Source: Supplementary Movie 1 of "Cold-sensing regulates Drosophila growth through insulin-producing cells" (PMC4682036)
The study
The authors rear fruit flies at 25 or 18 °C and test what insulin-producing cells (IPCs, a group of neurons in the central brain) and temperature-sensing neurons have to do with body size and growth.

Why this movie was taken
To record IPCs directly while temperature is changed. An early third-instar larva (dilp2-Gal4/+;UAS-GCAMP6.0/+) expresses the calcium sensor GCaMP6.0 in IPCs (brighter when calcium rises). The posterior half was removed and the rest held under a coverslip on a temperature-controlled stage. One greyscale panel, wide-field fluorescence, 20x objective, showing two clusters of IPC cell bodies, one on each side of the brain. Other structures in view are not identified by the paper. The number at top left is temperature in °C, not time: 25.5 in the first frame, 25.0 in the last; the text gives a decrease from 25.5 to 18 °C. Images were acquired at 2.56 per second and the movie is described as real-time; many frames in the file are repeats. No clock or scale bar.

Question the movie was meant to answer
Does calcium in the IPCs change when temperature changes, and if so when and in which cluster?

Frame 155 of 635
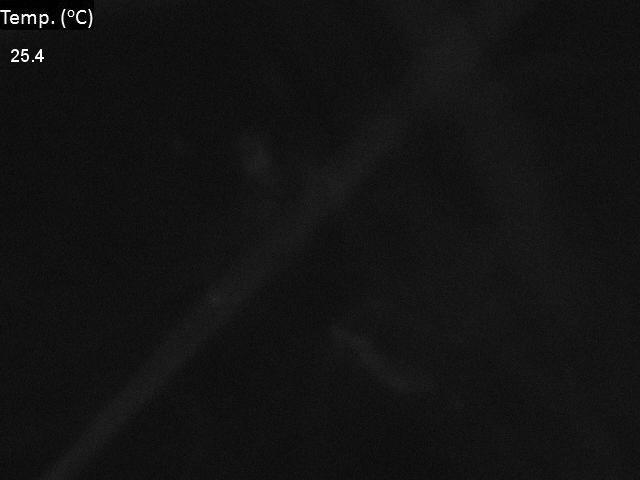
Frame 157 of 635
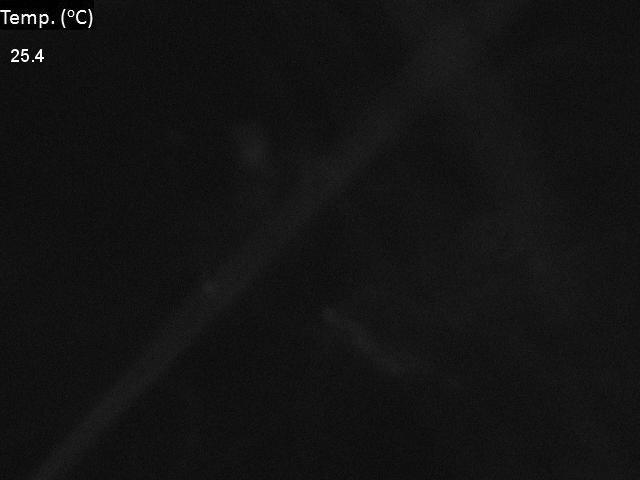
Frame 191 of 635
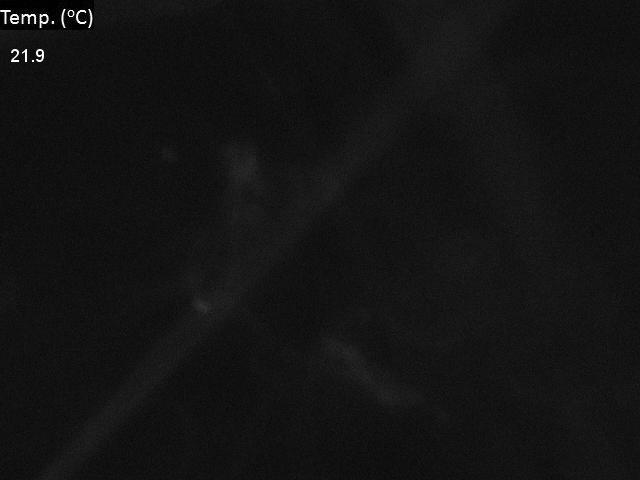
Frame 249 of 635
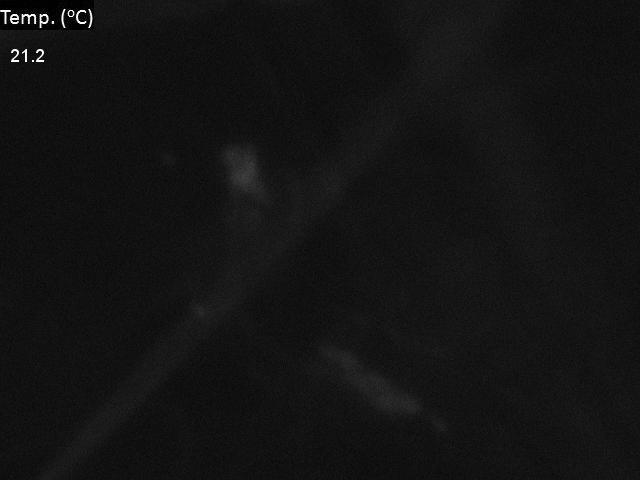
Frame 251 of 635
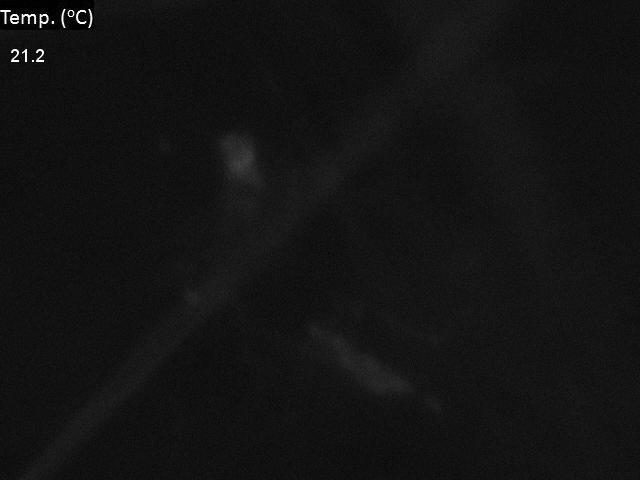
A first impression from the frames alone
The two hemispheres' IPCs respond to one cooling at different times and strengths. Frames: the compact group is already bright at 200 (21.7 °C reading) while the elongated group is near its earlier level. The elongated group brightens by 218-236 as the compact one declines. Measurements in the notes put the peaks about 20-25 frames apart, near fivefold versus about 1.8-fold. Neurons coupled in one pool or driven by one shared input might be expected to rise together. Inference: each side may have its own sensory input, threshold or excitability, or one side may be recruited through the other. Uneven cooling, depth or focus could also produce it, and the elongated group only regains its frame 1 brightness.

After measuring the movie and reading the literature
Left and right insulin cells respond seconds apart
In one cooled fly larva the insulin-producing cells on one side of the brain lit up strongly about eight to nine seconds before those on the other side, a difference the source paper already plots for this animal and, in a related experiment, calls asynchronous.

Larval insulin-producing cells form one cluster in each brain half. In the single larva cooled here, both clusters brighten, but not together. The tests that would show why (turning the larva round, local thermometry, volumetric imaging, silencing one side) cannot be run on these files, so the cause is untested.

What is seen: after registration, the compact cluster peaks at frame 207 and the elongated one at 231. Half-rises are 196-197 and 216-217 across ROI widths and smoothings, and pixel peak times do not overlap (205-209 v 225-235). The lag is 8-9 s. The compact response is larger, 5.6-fold v 2.5-fold, or +85-147% v +23-40% without background subtraction, so the ratio depends on method. The elongated cluster only regains its initial brightness.

What goes against a simple story: the elongated cluster makes a small step first, at 179 against 183, and drift does not predict it. Its centroid moves about 15 px while it brightens, so different cells light in turn or the tissue deforms. It faded before cooling. The temperature label is stale over frames 101-173, so no threshold can be inferred. In Fig. 4g the two sides rise almost together under ice water.

Asynchrony appears in 2 of 2 movies where these cells respond. In Movie 5, where cold-sensing neurons are driven by light, first rises are at frames 107 and 149 and largest peaks at 129 and 188. None of the 4 clusters in the 2 control movies rises by 15%. No second cooling movie exists, so which side leads is not testable. The light experiment shows that a thermal gradient is not needed for asynchrony, though it does not exclude one here. The best account is that the clusters are not tightly coupled and reach their large rises separately; recruitment of one side by the other remains possible.

The paper already contains this. Fig. 2b plots both groups from this experiment with the lag, and the Fig. 4e legend calls the light-driven responses "asynchronous". Supplementary Figs 5 and 18 show the silent controls. The nearest outside paper opened, PMC11893105, reports mixed synchronous and asynchronous activity among adult cells. A by-product: the early Group 2 saw-tooth in Fig. 2b may largely be movement, because a fixed ROI reproduces its rise and dip and a registered ROI does not.

Verdict: the lag is real in this larva, its cause is open, and it is not new.

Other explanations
1. One side recruits the other, about 15%. For: a process joins the clusters in the amplitude map; one side precedes in each of 2 movies. Against: the later side makes the first small step in Movie 1 (179 v 183); lags differ (8-9 s v 11-24 s). Needs unilateral silencing; not run.
2. Uneven cooling, about 10%. For: no local thermometry, coarse label. Against: Movie 5 is asynchronous without cooling, but that is a different larva and stimulus, so it does not exclude a gradient here.
3. Focus, drift or depth, about 5%. For: large early drift; the elongated group faded before cooling and its centroid shifts about 15 px during its rise. Against: little drift in 193-211, steady trachea, step not predicted by drift. More serious for amplitude than for lag.
4. Coincidental spontaneous events, about 5%. For: n = 1, both groups start bright and decay. Against: no rise above 15% in 4 of 4 clusters of the 2 control movies, with the same measure that finds Movie 5's peaks.

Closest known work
PMC4682036 (source, opened): same phenomenon, same larva (Fig. 2b), named asynchronous for light activation (Fig. 4e). Cause untested there.
PMC11893105 (opened, passages): nearest outside paper. Adult IPCs; some IPCs in one fly are synchronised, others differ in onset and duration. Differs: adult, modulatory input, no left-right comparison under cooling in the passages read.
PMC8177888 (opened, passages): larval connectome, sensory and interneuron input to IPCs; no timing.
PMC5055474 (opened, passages): larval dilp2>GCaMP3 with leucine; no side-to-side timing found.
PMC8353279 (opened, passages): Dilp7 neurons, IPCs, temperature; fixed-tissue GCaMP.
PMC4851551, PMC11459462 (search result only): larval cool cells.
Left as new: only measured numbers and the small early step; not the asynchrony.

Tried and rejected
Repeated frames or a splice: none among decoded frames. In-plane drift as the source of the early step: rejected by fit. Temperature thresholds: rejected, label stale. First registration failed on a software argument, redone. First Movie 5 measure missed the later side's first event and gave onset 179; corrected to 149. Tracker jitter in Movies 2 and 6 was removed with a jitter-tolerant measure. A travelling wave within the elongated group: half-rise 215-221 and centroid shift are compatible with sequential recruitment but too weak to claim in one sample.

